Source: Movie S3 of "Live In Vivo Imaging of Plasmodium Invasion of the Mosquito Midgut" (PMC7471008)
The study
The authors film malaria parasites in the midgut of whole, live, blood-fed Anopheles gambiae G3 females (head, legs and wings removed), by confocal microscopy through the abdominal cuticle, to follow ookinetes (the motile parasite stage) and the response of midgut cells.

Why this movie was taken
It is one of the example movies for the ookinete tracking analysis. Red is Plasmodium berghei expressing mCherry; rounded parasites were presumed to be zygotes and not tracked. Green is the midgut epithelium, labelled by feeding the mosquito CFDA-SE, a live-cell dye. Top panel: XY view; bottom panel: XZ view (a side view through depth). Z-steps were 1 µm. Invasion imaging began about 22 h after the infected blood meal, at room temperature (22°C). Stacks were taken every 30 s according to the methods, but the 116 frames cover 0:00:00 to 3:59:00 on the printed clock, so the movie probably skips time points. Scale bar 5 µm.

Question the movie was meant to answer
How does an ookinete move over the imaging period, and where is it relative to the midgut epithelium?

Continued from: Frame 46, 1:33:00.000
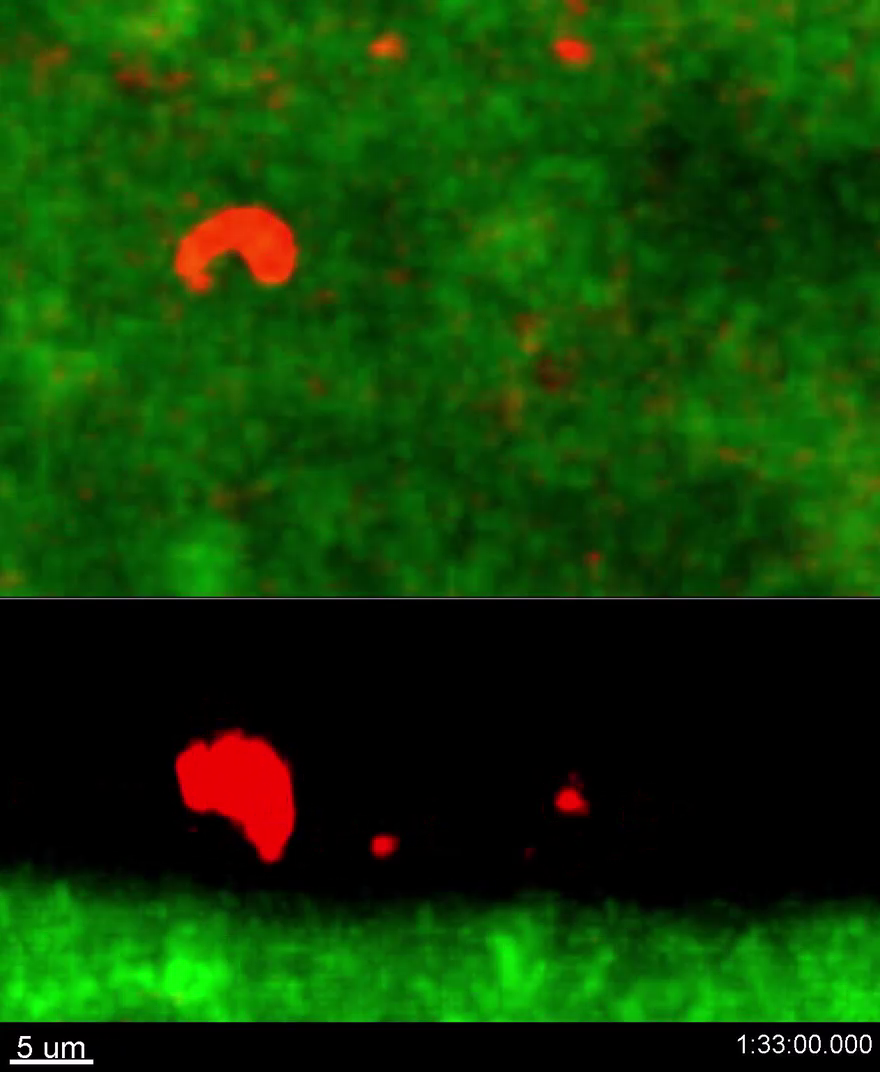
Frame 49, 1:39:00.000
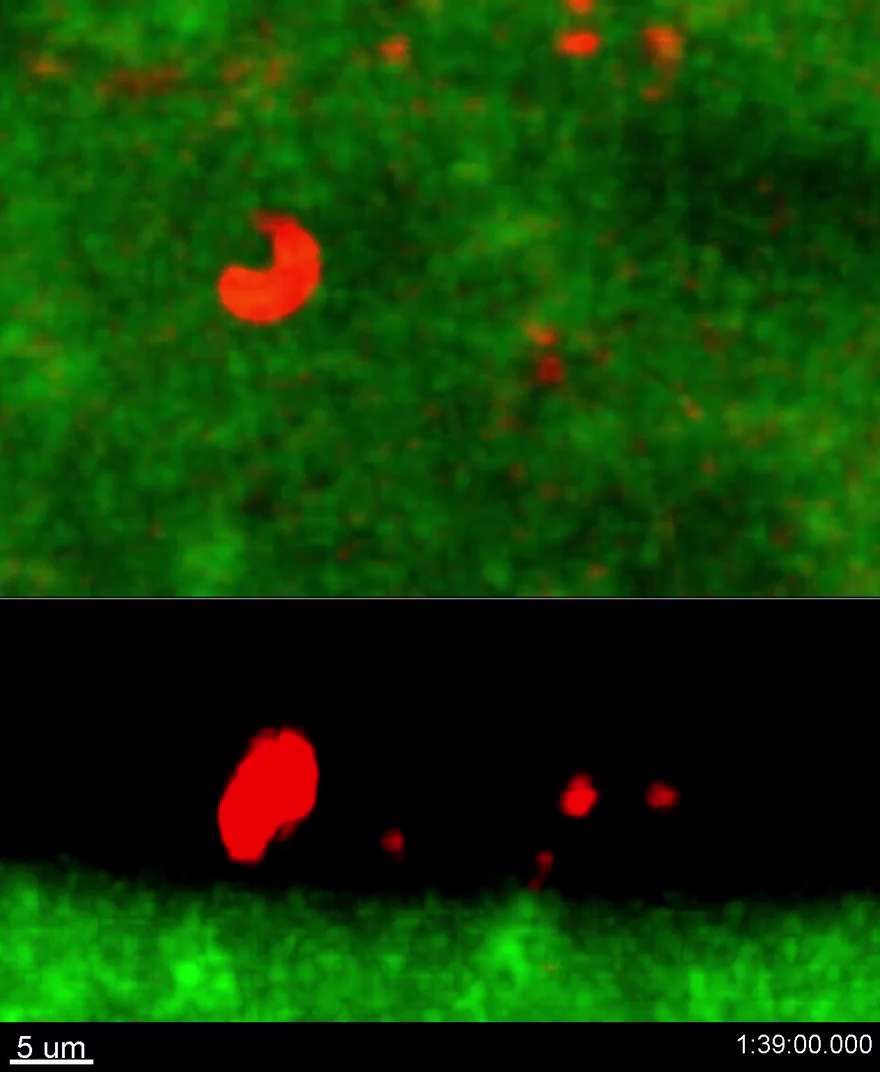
The ookinete is in sustained clockwise circling, so the restart was not a brief jerk. The crescent turns about another 135° in six minutes, bringing the total since the stall to nearly three-quarters of a circle. Its leading end runs around the arc while the rest of the body follows, at about 1 µm per minute along the curve. Its centre shifts only about 2.5 µm, and nearby mCherry specks shift about 0.5 µm, so this is motor-driven gliding rather than carriage.

In side view the leading end stays lowest throughout, 1.5 to 2 µm above the CFDA-SE layer, even though it has moved to the opposite side of the circle. On a fixed tilted circle it should probably have risen by now. The tilt therefore travels with the cell, as in a downward-pointing spiral, yet it gains almost no depth. It may be skimming a barrier such as the unseen peritrophic matrix or the microvillar coat. The epithelium beneath remains continuous and unentered.

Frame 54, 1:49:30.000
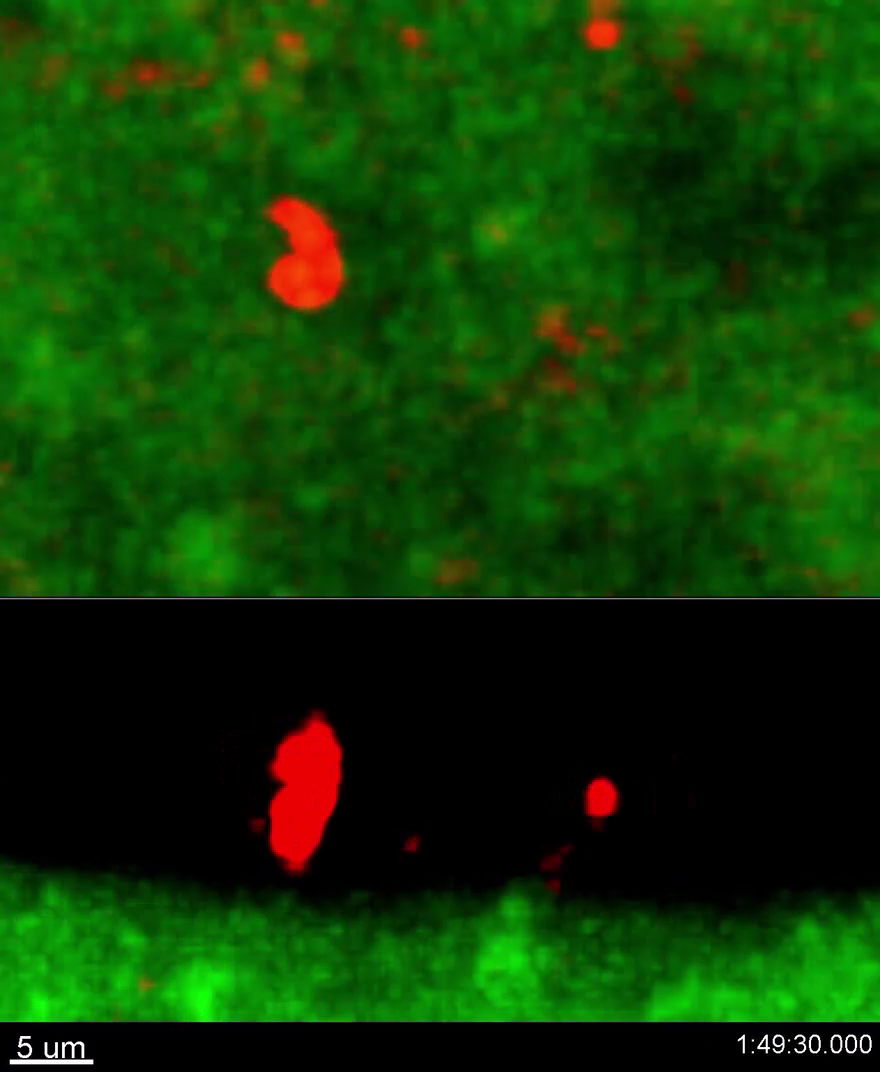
The ookinete is still circling by active gliding, and it has sped up. Its crescent turns almost another full circle clockwise in 10.5 minutes, slowly until about 1:43:30, then through roughly two-thirds of a circle by 1:49:30. That later burst is about 1.5 µm per minute along the curve. Its centre moves only about 2.5 µm, and luminal mCherry specks shift just over 1 µm the same way, so some carriage continues, but it cannot produce the turning.

The leading end remains the lowest part through most of the turn, supporting the spiral reading. By 1:49:30 the cell stands more steeply, about 9 µm tall in side view, and its rounded leading lobe is probably pointing down. Its lowest point lifts to about 2 µm above the CFDA-SE layer near 1:45:30 and comes back to about 1.5 µm, the same distance as before the turn. The spiral therefore dips and lifts within a narrow band, close to the 1 µm depth steps, and makes no net descent. It may be pressing against a barrier; the epithelium below remains continuous, with no entry.

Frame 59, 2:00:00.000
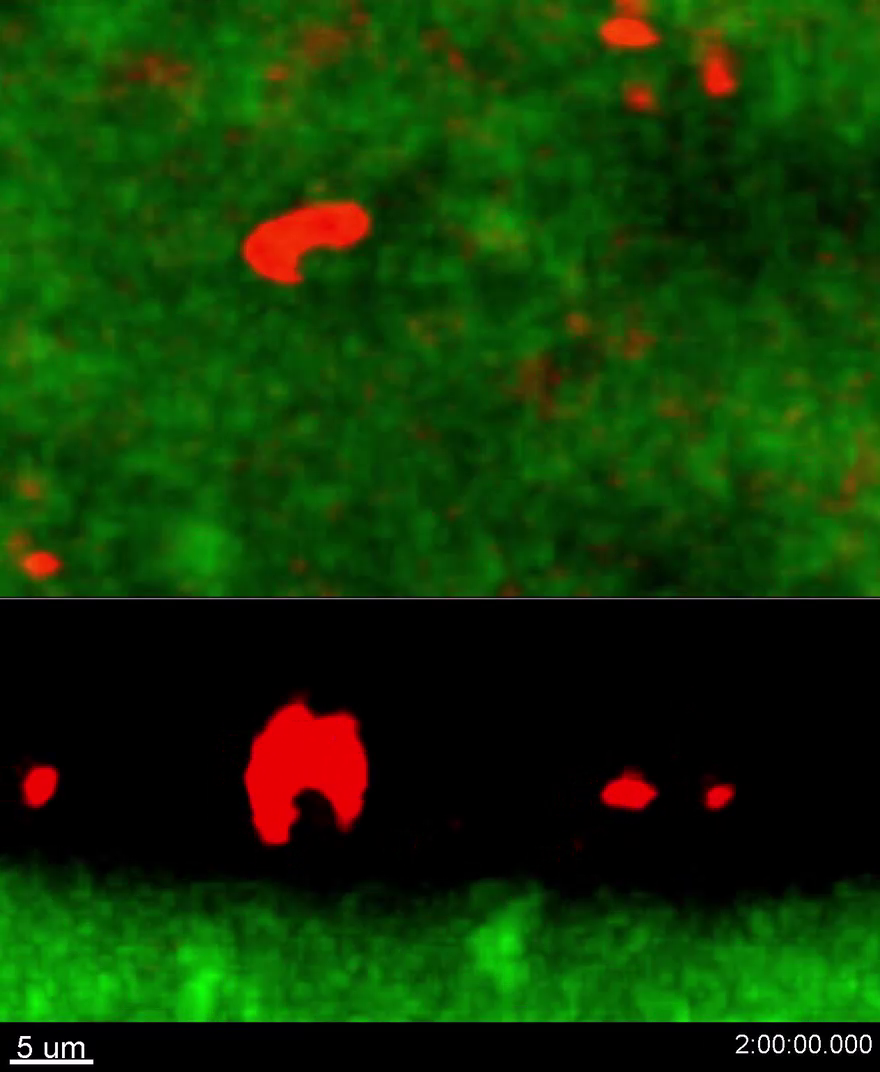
The ookinete keeps gliding in a tight clockwise circle, but its downward-pointing end has lifted instead of pushing into the gut wall. Its crescent turns through about 210°, nearly two-thirds of a circle, in 10.5 minutes, roughly 1 µm per minute along the curve, so it has eased from the previous burst. The cell ends within about 1 µm of where it began, while luminal mCherry specks slide about 1.5 µm past it. Its motor is therefore probably working against local resistance or brief adhesion, rather than the cell being passively carried.

The leading end is lowest until about 1:56:00. By 2:00:00 the body arches in side view with both ends toward the epithelium, and the trailing end is about 1 µm lower. This weakens my earlier idea of a spiral whose tilt travels with the cell; circling in a tilted plane now fits as well. The gap holds near 1.5 µm until 1:54:00, then widens to about 2.5 µm, and the CFDA-SE layer stays continuous, with no entry.

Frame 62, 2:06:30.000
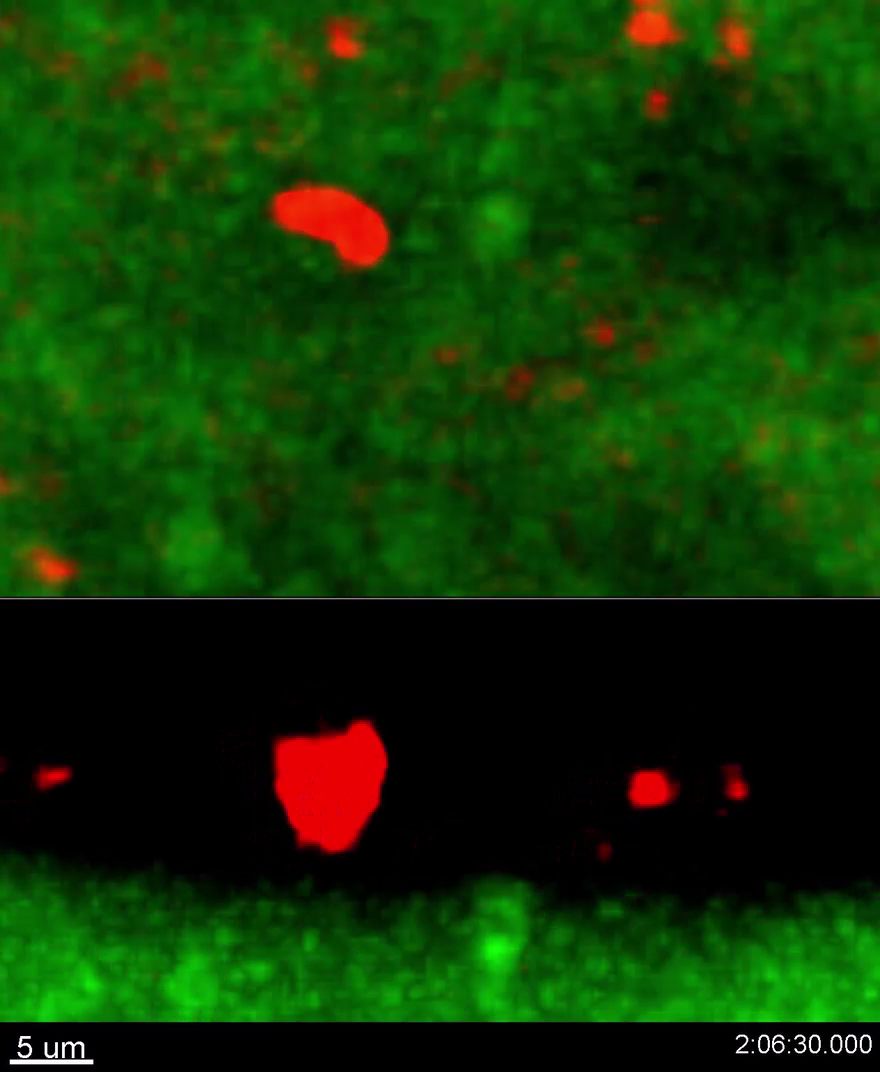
The ookinete keeps gliding along its own curve, but its loop now stands steeply against the gut wall, so much of the motion runs in depth. From above it looks nearly straight by 2:02:00–2:04:00, yet in side view it is still tightly bent, an arch with both ends toward the epithelium. The trailing end rises nearly 2 µm by 2:04:00, while the leading end first lifts a little and then sinks by under 1 µm, as expected if the body feeds around the arch; rocking in place could look similar. By 2:06:30 the crescent has swung roughly 50° clockwise from above and the arch's opening has closed in side view, probably as the loop turned.

This supports circling in a tilted plane, and top-view turning alone would now understate speed. The centre shifts about 2 µm, with luminal mCherry specks moving just over 1 µm, so carriage may explain about half of the net travel. The gap to the CFDA-SE layer opens from about 2.5 to 4 µm by 2:04:00 and closes again to just over 2 µm at 2:06:30, so the loop lifts away from the wall and dips back without becoming entry.

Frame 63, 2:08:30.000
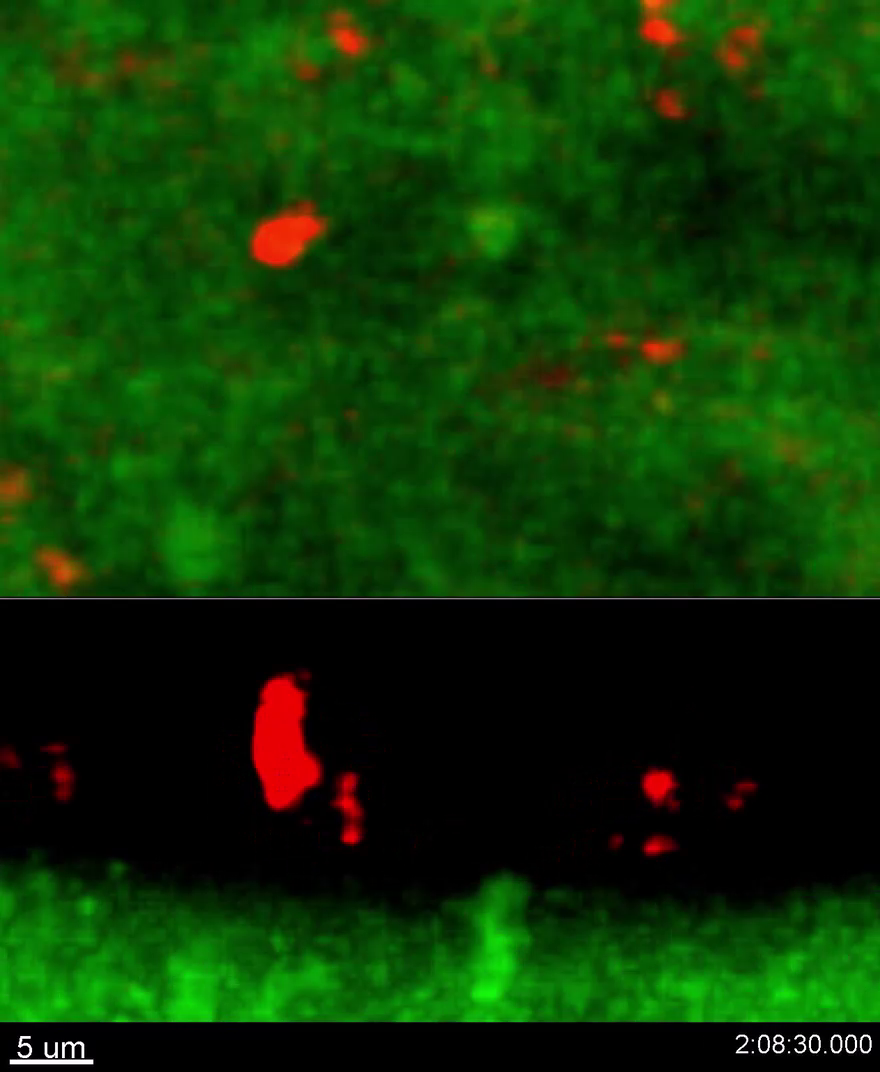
The ookinete has swung upright and climbed away from the gut wall, its fastest move for some time. In two minutes its centre shifts about 3 µm sideways and nearly as far in depth, roughly 2 µm per minute overall. From above it shrinks to a stub because it is seen nearly end-on, while in side view it stands as a gently bent rod about 8 µm tall, though axial blur adds some height. Luminal mCherry specks move only about 0.5 µm, in the opposite direction, so this is probably motor-driven gliding up the steep side of its tilted loop, or out of the loop; a pivot could contribute. The gap to the intact CFDA-SE layer widens from about 2 to 5 µm, so the approach is reversed, without invasion.

The mCherry beads beside its lower end are probably not shed material. They match a speck over 10 µm away across the wall, which the side view, summing the whole field, places next to the parasite and which the cell had been hiding.

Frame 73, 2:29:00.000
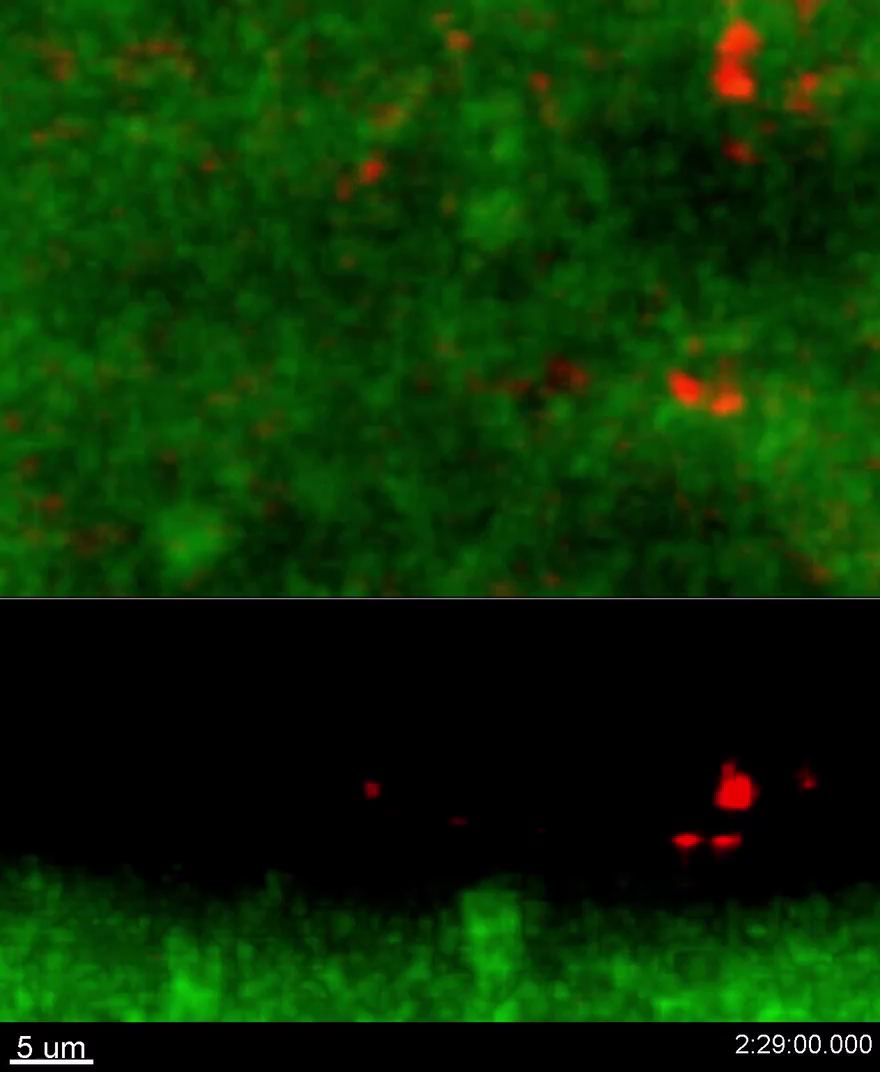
The ookinete goes on climbing upright away from the epithelium and then becomes almost undetectable, so it leaves view by moving inward or being masked rather than by invading. By 2:12:30 it is a thinner rod whose lower end has risen about 2 µm, to roughly 7 µm above the CFDA-SE layer. Its mCherry does not simply run down: only a piece about 3 µm tall is visible at 2:14:30, but at 2:16:30 a longer, slanted stretch of the cell shows again at the same height. It is gone from side view at 2:19:00, and a faint point at that height, roughly 4 µm along the wall, is the last possible trace at 2:21:00–2:23:00.

A signal that drops, partly returns and drops again while the cell rises suggests that patchy, light-absorbing luminal material, perhaps blood or haem, is passing between the parasite and the objective. Haem aggregates are known within or near the peritrophic matrix of *Anopheles gambiae* (PMC4138372). Death with leakage of mCherry cannot be excluded, but no step of it is seen. Bleaching fits poorly, because distant mCherry specks stay bright.

Those specks move about 5 µm while CFDA-SE patches barely shift, so luminal sliding continues around the hidden cell. The epithelium remains continuous.

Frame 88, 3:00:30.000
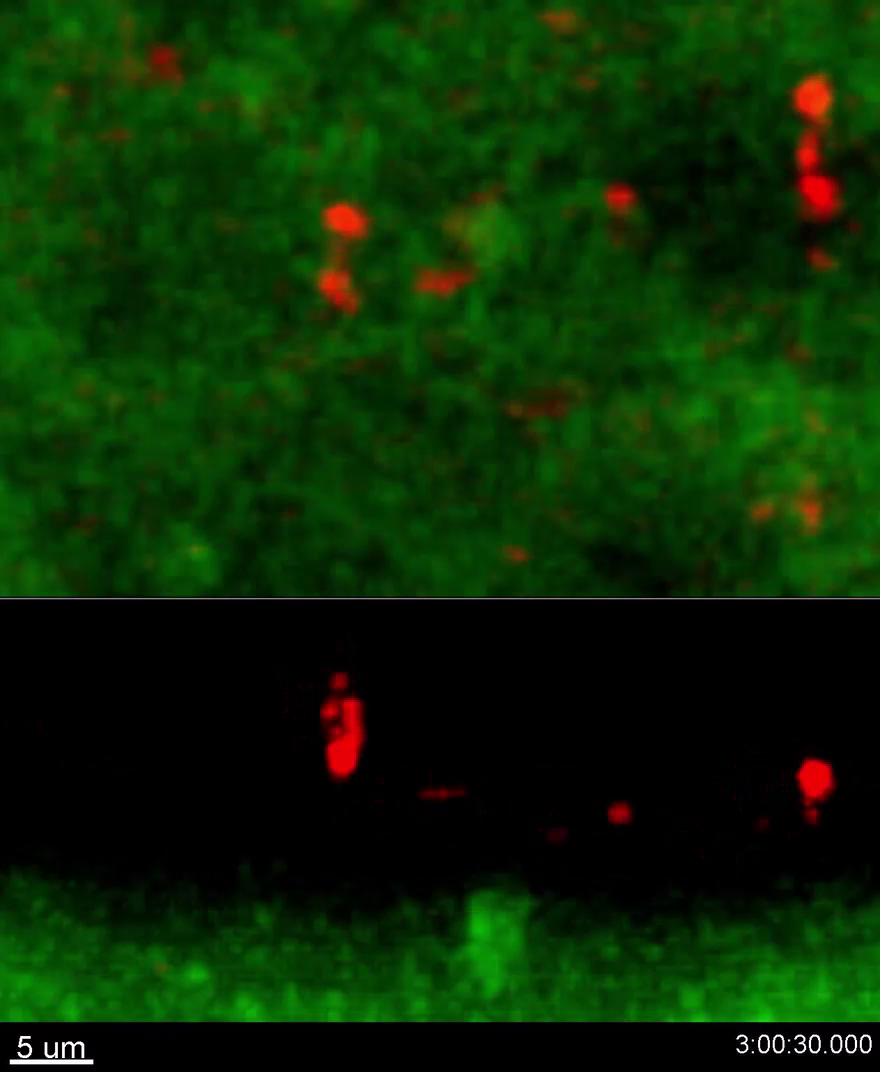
An ookinete-sized parasite body is again visible well inside the lumen, and its mCherry comes and goes without any entry into the gut wall. It returns at 2:31:30 at the height where the climbing cell faded, as a compact mass 9 to 10 µm above the CFDA-SE layer. It nearly fades at 2:35:30, opens into a slanted rod 5 to 6 µm long by 2:41:30, and is almost gone by 2:54:00. By 3:00:30 it is back near the same spot, about 6 µm tall and two-lobed from above, as expected for a bent cell on edge.

The matching height and the repeated fading and recovery suggest that this is the same cell, hidden for a while behind light-absorbing blood or beyond detectable depth, though a second parasite cannot be excluded.

Luminal specks slide together about 8 µm over the interval while the epithelium moves only about 1 µm. The body shares part of that motion until 2:54:00 but drifts sideways the other way, so weak gliding, turning or uneven flow may contribute. By 3:00:30 its lower end is lower again, about 7 to 8 µm from the intact epithelium.

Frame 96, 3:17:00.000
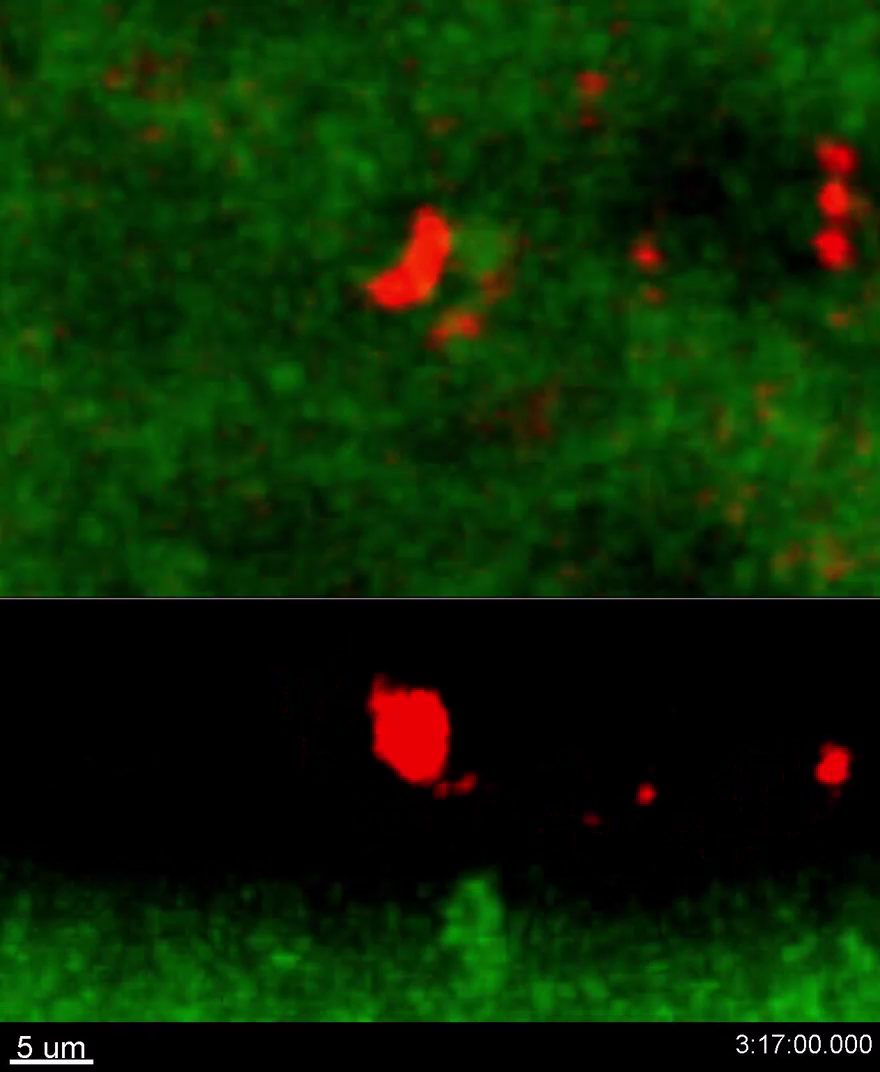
The parasite seen deep in the lumen is an intact, bent ookinete. By 3:06:30 it has opened into a full crescent with strong mCherry, then it shortens from above as it turns or tilts. At 3:15:00 only two small pieces remain, yet the whole crescent is back at 3:17:00. A lysed cell could not refill with mCherry in two minutes, so the fading here is not loss of the cell. Distant mCherry specks stay visible throughout, which points to local masking, perhaps by light-absorbing blood, or to brief movement out of detectable depth.

Between the two clear crescents, the body swings roughly 70° clockwise, the earlier gliding direction. It ends about 4 µm along the wall, while the specks travel a similar distance but largely at right angles to it. That mismatch favours renewed motor-driven gliding within moving luminal material, though uneven flow could contribute. Its lower end stays 6 to 7 µm from the continuous CFDA-SE layer, so recovery of motion has brought no invasion.

